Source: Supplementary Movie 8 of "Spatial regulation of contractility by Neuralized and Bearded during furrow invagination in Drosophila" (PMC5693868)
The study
The authors image living Drosophila embryos during ventral furrow formation, when ventral (mesoderm) cells constrict their apices and fold inward. They ask how the ubiquitin ligase Neuralized and its inhibitors, the Bearded (Brd) family proteins, bear on this process, and what part the neighbouring ectoderm plays.

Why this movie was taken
It compares three genotypes side by side: wild-type (left), Brd mutant lacking all eight Brd family genes, which are normally expressed in the ectoderm (middle), and Tom>RhoV14, expressing constitutively active Rho1 in the ectoderm (right). Top panels: MyoII-GFP alone (white), reporting myosin II. Bottom panels: MyoII-GFP (green) merged with the membrane marker Gap43-Cherry (red). Spinning-disk imaging; ventral to ventral-lateral views. The printed clock is in minutes, from -15 to 50, with 0 at the onset of apical constriction; 66 frames, so about 1 min apart. No scale bar is visible.

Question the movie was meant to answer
Where and when does myosin II accumulate in ventral and ectodermal cells in each genotype, and how do the tissue surface and furrow change over time?

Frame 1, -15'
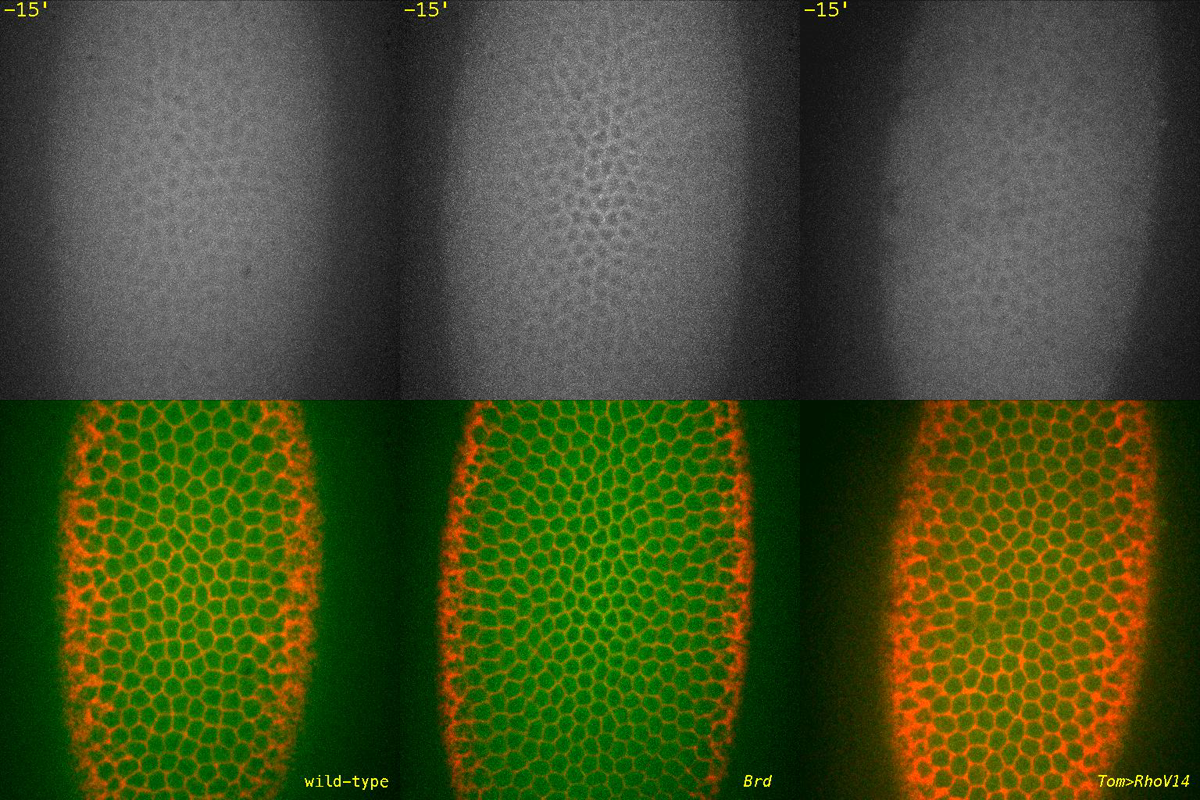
The ventral epithelium of each embryo is still quiet, a sheet of similar-sized cells with no sign of the coming furrow. At this stage the blastoderm is probably finishing cellularization, with much of its myosin at the advancing membrane front well below this surface. Gap43-Cherry outlines closely packed polygonal apices, and MyoII-GFP is mostly a diffuse cytoplasmic haze, without the bright medial-apical patches that would mark constriction. The Brd embryo shows stronger myosin outlines in the middle of its imaged surface. That is not its ventral midline: in the authors' segmentation of this same embryo (Supplementary Movie 5) the mesoderm lies toward one flank, so the outlines probably reflect focal depth where the surface is nearest.

From other work, Twist and Snail specify the ventral mesoderm, where Fog and T48 signalling recruits RhoGEF2, activating Rho1 and Rho kinase so that myosin II pulls on apical actin. Cells linked by adherens junctions then shrink their apices together and fold inward, while the neighbouring ectoderm must yield and move ventrally. Snail represses Brd genes in the mesoderm, freeing Neuralized there, whereas Brd proteins restrain it in the ectoderm.

Loss of the Brd family should therefore release Neuralized in the ectoderm, and RhoV14 should drive contractility there directly. If the two look alike, excess ectodermal myosin may be what opposes the furrow.

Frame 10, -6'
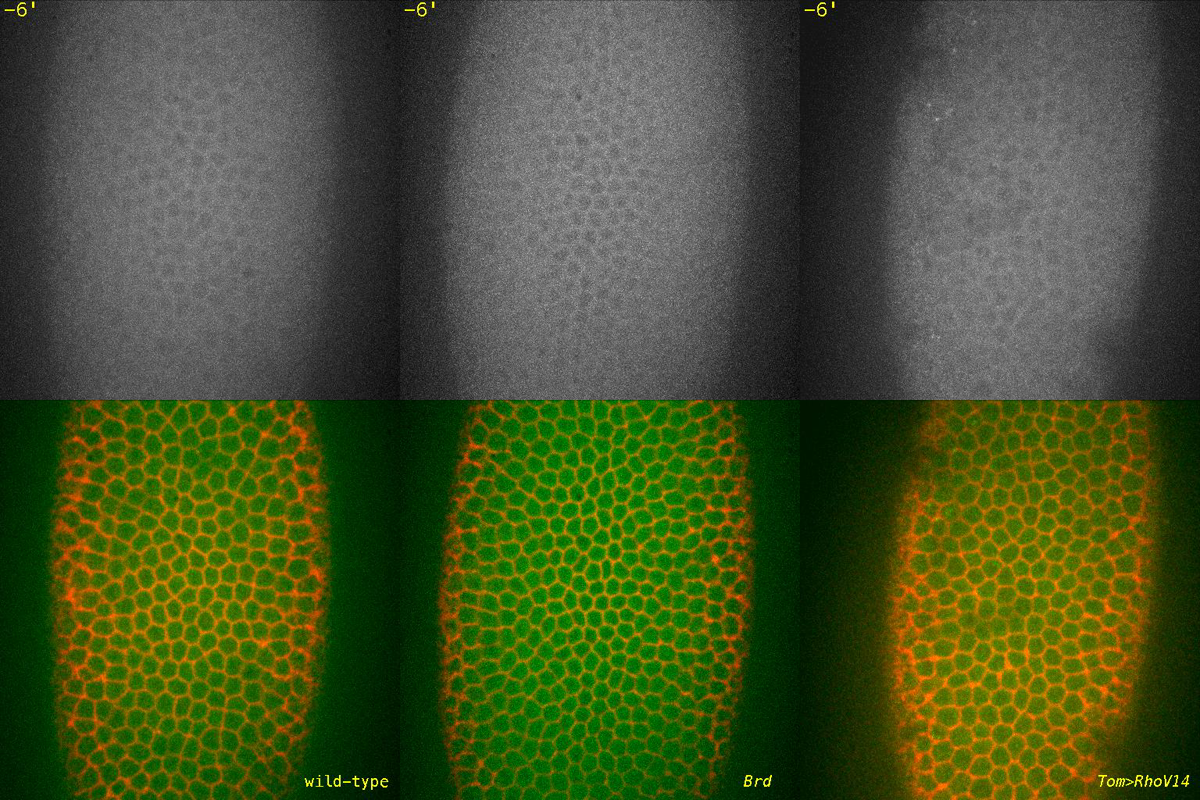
All three ventral epithelia remain unconstricted, but the RhoV14 embryo is starting to recruit myosin before either of the others. At -6', a few small MyoII-GFP foci dot the surface near one margin of that embryo, while the rest keeps only diffuse signal. Active Rho1 could be turning on Rho kinase there without waiting for the Fog/T48 cue. Nothing yet marks the midline in this embryo, so the cells could be ectoderm, or mesoderm if the embryo is tilted. The foci are few, new and on one side only, so they need to persist before they count as ectopic contractility.

Wild-type and Brd cells still show no medial-apical MyoII-GFP and keep broad, similar apices. Brd loss therefore has no visible effect on cortical myosin yet. The stronger Brd outlines in the middle of the field fade over a few minutes, so they were not early constriction.

In all three genotypes, the ruffled Gap43-Cherry signal along the flanks thins into clearer cell outlines. Cells are probably flattening apical membrane folds as cellularization finishes, although a slight focus change could contribute.

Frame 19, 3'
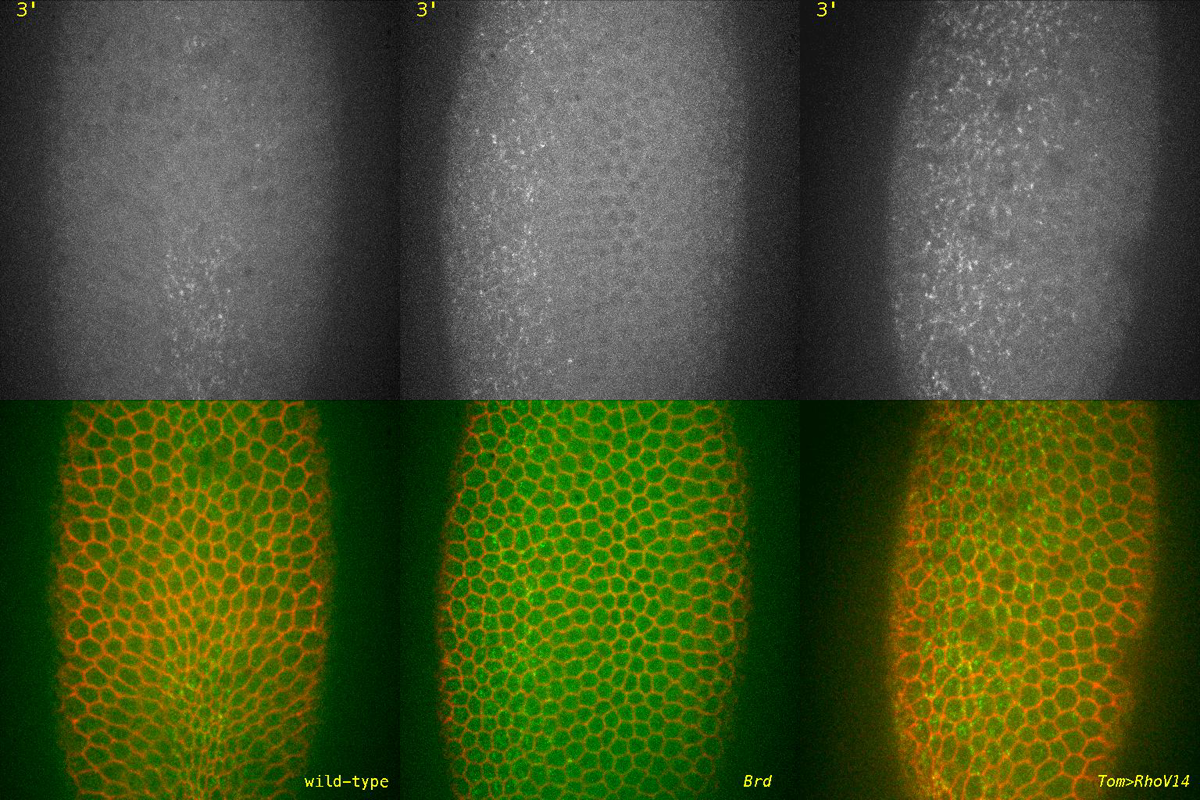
Wild-type mesoderm has started to constrict. MyoII-GFP foci, barely visible at 0', gather by 3' in a narrow band along the ventral midline, densest at one end of the field, and apices there shrink and crowd together. This probably reflects Fog/T48-driven Rho1 activation, with constriction not yet synchronous along the axis.

The Brd embryo recruits myosin on nearly the same schedule, in a broader band off-centre toward one flank, but its apices show little clear narrowing. The band coincides with the cells the authors mark as central mesoderm in this same embryo (Supplementary Movie 5), so this is a tilted, ventral-lateral view rather than ectoderm freed from Brd inhibition.

RhoV14 cells lead: foci rise sharply from -2', two minutes or more before the wild-type embryo shows any, and by 3' are many times more numerous, many lying inside cell outlines, without a coherent constricting strip. They are densest toward one side, so this embryo may be tilted too and much of this myosin may be mesodermal. Active Rho1 could explain the lead, although differences in reporter level or in how the clocks were aligned could contribute.

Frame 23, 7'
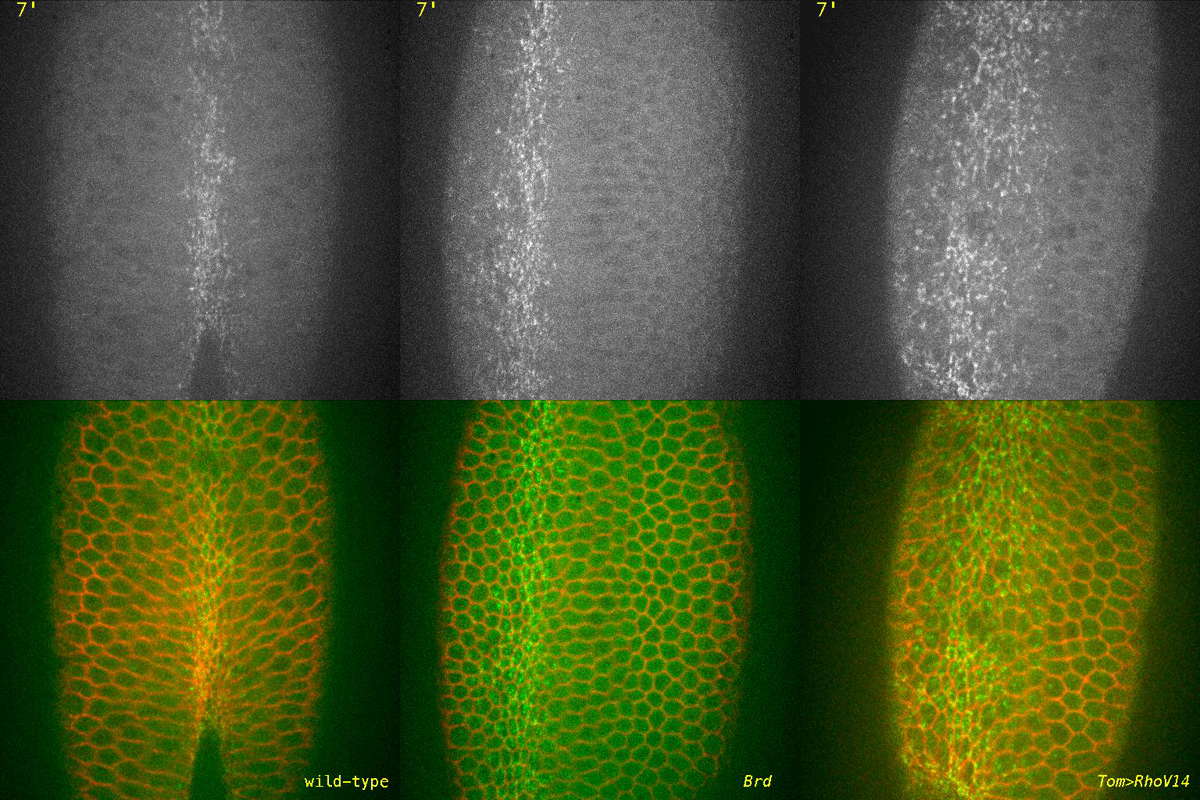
Wild-type mesoderm passes from constriction to folding. MyoII-GFP fills in along the midline from the end that started first, and the crowded apices there drop below the imaged surface by 6', opening a furrow that lengthens by 7'. Neighbouring cells stretch toward the midline without medial myosin foci of their own, so the ectoderm is probably being pulled and yielding.

Brd cells now constrict too: their myosin condenses into a denser strip of small apices, and cells on the wider flank elongate toward it, as expected for tilted mesoderm pulling on ectoderm. No furrow has opened, but even wild-type has folded at only one end.

RhoV14 myosin brightens and links into strands running along the axis, yet constriction is uneven, with small apices crowding around larger ones. The wider flank stretches without clear foci, which fits most of this myosin being mesodermal. Scattered foci on the narrow flank remain ambiguous.

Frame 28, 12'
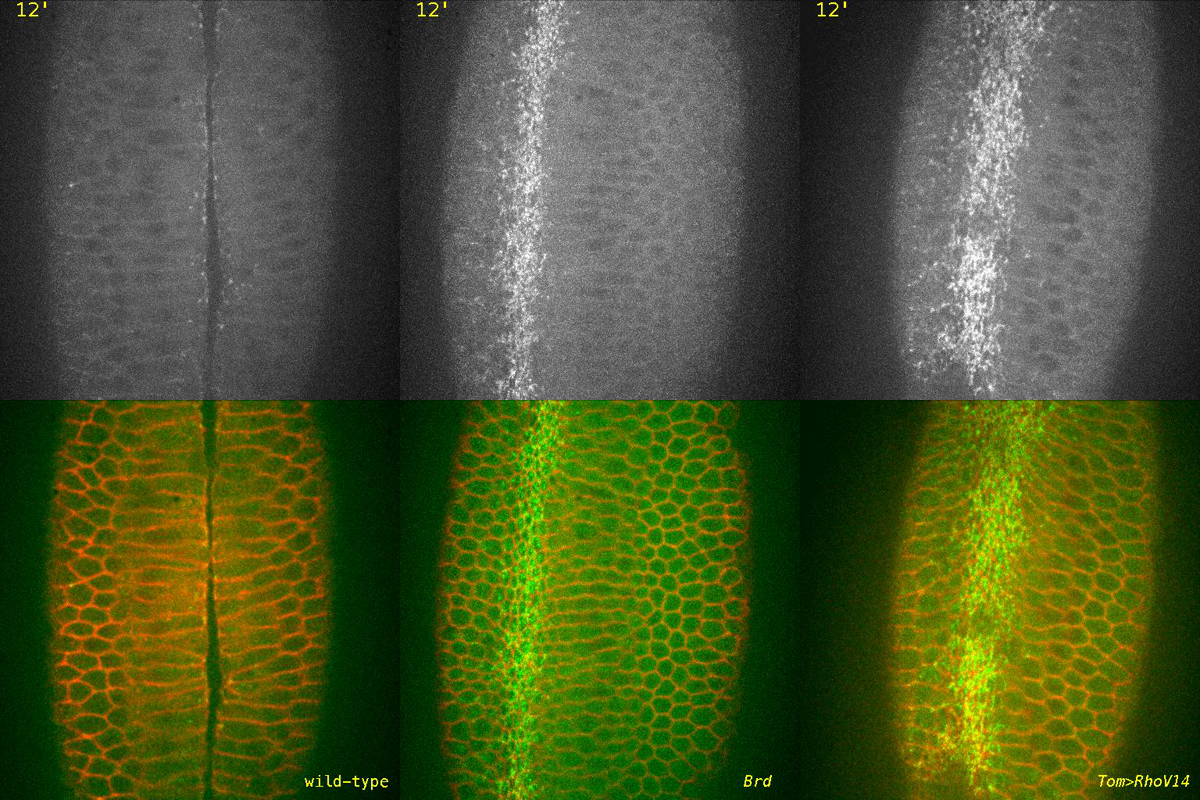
Wild-type mesoderm internalises while both altered embryos hold their constricting cells at the surface. The wild-type furrow extends steadily until 10', then opens along the rest of the midline within about a minute, leaving a narrow slit by 12'. Midline MyoII-GFP disappears because its cells sink below the imaged plane, so this is not evidence that myosin disassembles. Several rows of flanking cells, now strongly stretched toward the slit without medial foci, are probably pulled in as the furrow draws tissue ventrally.

Brd and RhoV14 mesoderm does not lack myosin: in both, scattered foci condense into a dense, bright band of small apices, yet no furrow opens. RhoV14's coherent strip strengthens the mesodermal reading. Flanking cells elongate less than in wild-type, as expected if stiffer ectoderm resists being drawn in. Still, the wide flanks show no obvious ectopic medial myosin, so that resistance is inferred, and weaker force transmission remains possible. Whether folding is delayed or blocked is still open.

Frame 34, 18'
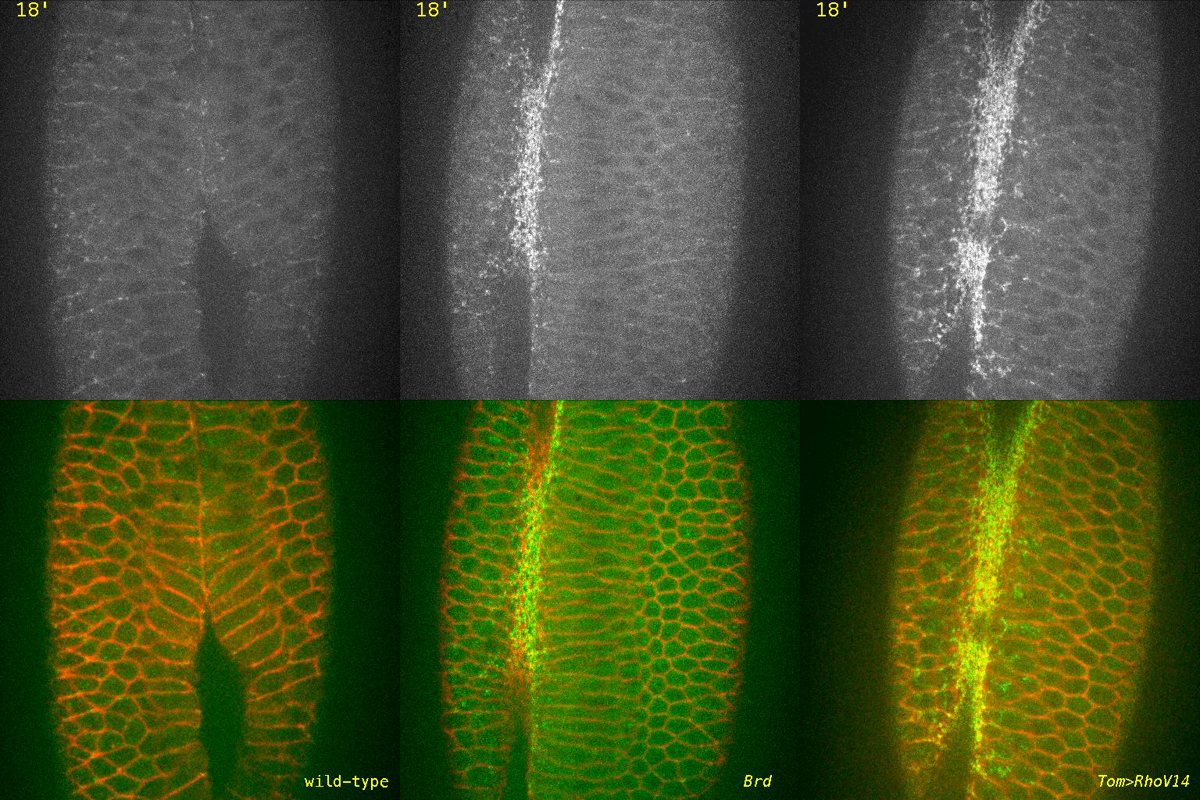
Folding in the two altered embryos now looks delayed rather than blocked, while the wild-type furrow is sealing. In wild-type, the flanks meet along much of the midline from about 13', leaving a straight seam. Toward one end the gap widens instead, and nearby cells slant around its tip, so closure is uneven along the axis. Some flank cells away from the gap look less stretched, suggesting relaxation after internalisation. Faint MyoII-GFP along their borders could be the start of germband-extension contractility.

Brd and RhoV14 mesoderm begins to sink at both ends of the field: one end from about 14–16', the other by 16–18'. The middle stays at the surface as a tighter, bright myosin band, so force is still being generated. In both mutants, MyoII-GFP foci persist in narrow-flank cells outside the band, and RhoV14 adds strands radiating from it. That fits ectopic ectodermal contractility resisting inward movement, though outlying mesoderm under tension could look similar.

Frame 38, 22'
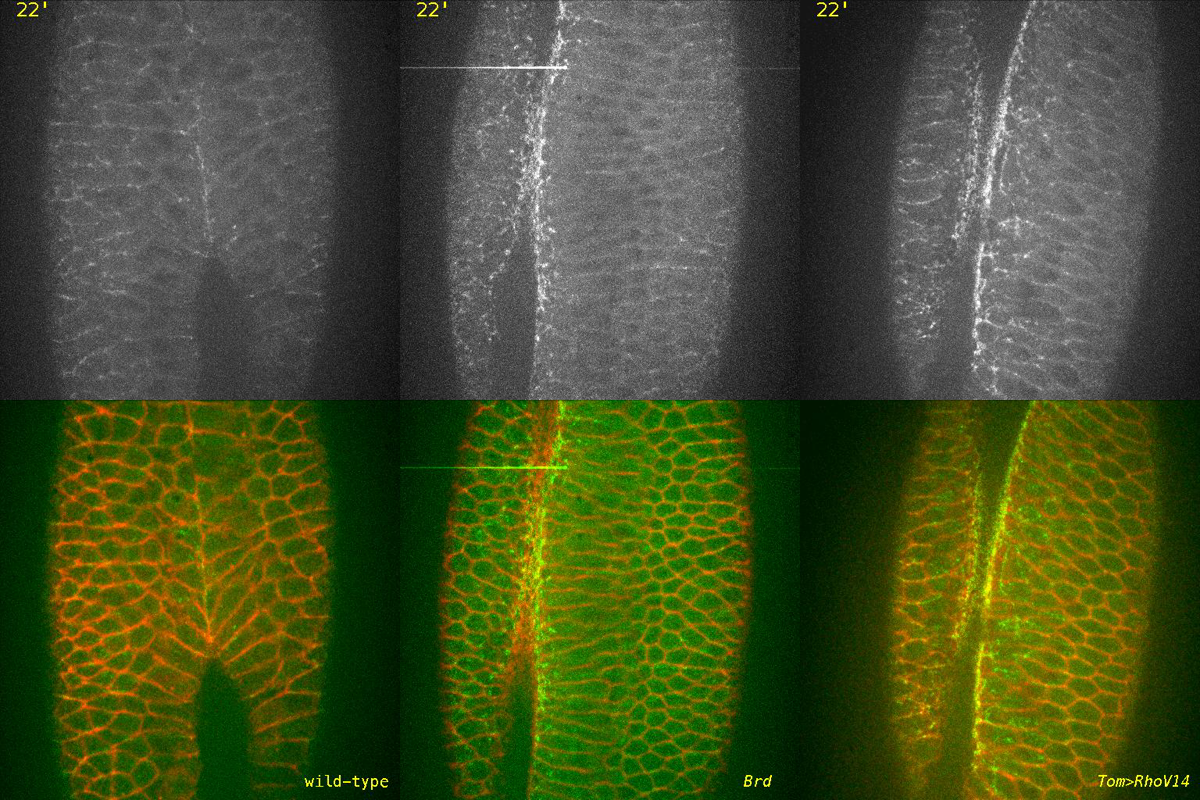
Mesoderm in both altered embryos is now folding in, so it was not fully blocked at the surface. It folds about ten minutes after this wild-type embryo, but another wild-type embryo in the study (Supplementary Movie 7) sinks only at about 15–17', so part of the lag may be embryo-to-embryo variation. In RhoV14, sinking spreads inward from both ends. The dense MyoII-GFP band thins, then splits by 21–22' into two bright strips lining a nearly continuous cleft. In Brd the band thins faster, between 19' and 20', but foci still bridge its middle at 22', so the furrow is less open there. The bright lip may be myosin-rich apices seen edge-on as they tip inward, or a tension cable at the mesoderm–ectoderm border.

Narrow-flank foci persist in both mutants, and in RhoV14 a few also dot wide-flank cells just behind the lip, where myosin marks borders running toward the cleft.

Wild-type ectoderm has begun to flow along the body axis, from about 0.15 to 0.5 cell lengths per minute along the field. That gradient stretches the tissue, as in germband extension. A faint MyoII-GFP line appears along the seam where the flanks meet.

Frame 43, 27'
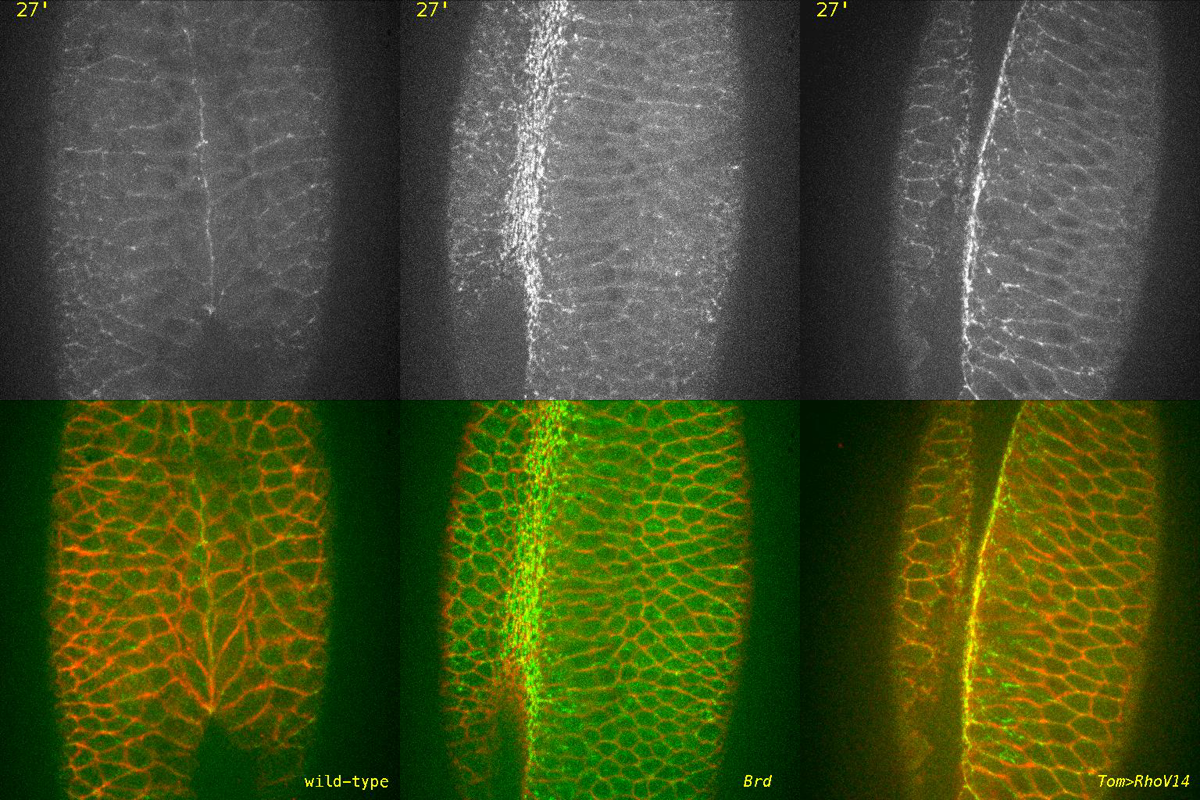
Brd mesoderm loses its fold while RhoV14 mesoderm stays in. From 24', the Brd midline strip widens again into a dense band of MyoII-GFP foci on small apices, covering most of the earlier depression; only one end remains sunken. A focus shift could re-expose shallow apices, but the authors' segmentation of this same embryo (Supplementary Movie 5) again marks mesoderm cells at the surface at 28', which favours rebound.

Over the same minutes Brd ectoderm begins to gather myosin inside its apices. On the wide flank, far from the band, small MyoII-GFP foci appear within Gap43-Cherry outlines from about 26', while wild-type cells keep theirs mainly at borders. This is the expected sign of Neuralized freed from Brd inhibition, and it coincides with unfolding, though timing alone does not prove cause. The Brd flank also starts to flow along the axis, and one row of borders perpendicular to the midline forms a faint myosin line.

RhoV14 keeps a continuous cleft, lined by an increasingly smooth MyoII-GFP strip on the wide-flank lip, while the opposite lip fades. Its ectoderm gains myosin at cell borders, hardly inside apices.

In wild-type, the seam's MyoII-GFP line becomes more continuous, and myosin sharpens on borders perpendicular to the midline, as enriched in germband extension.

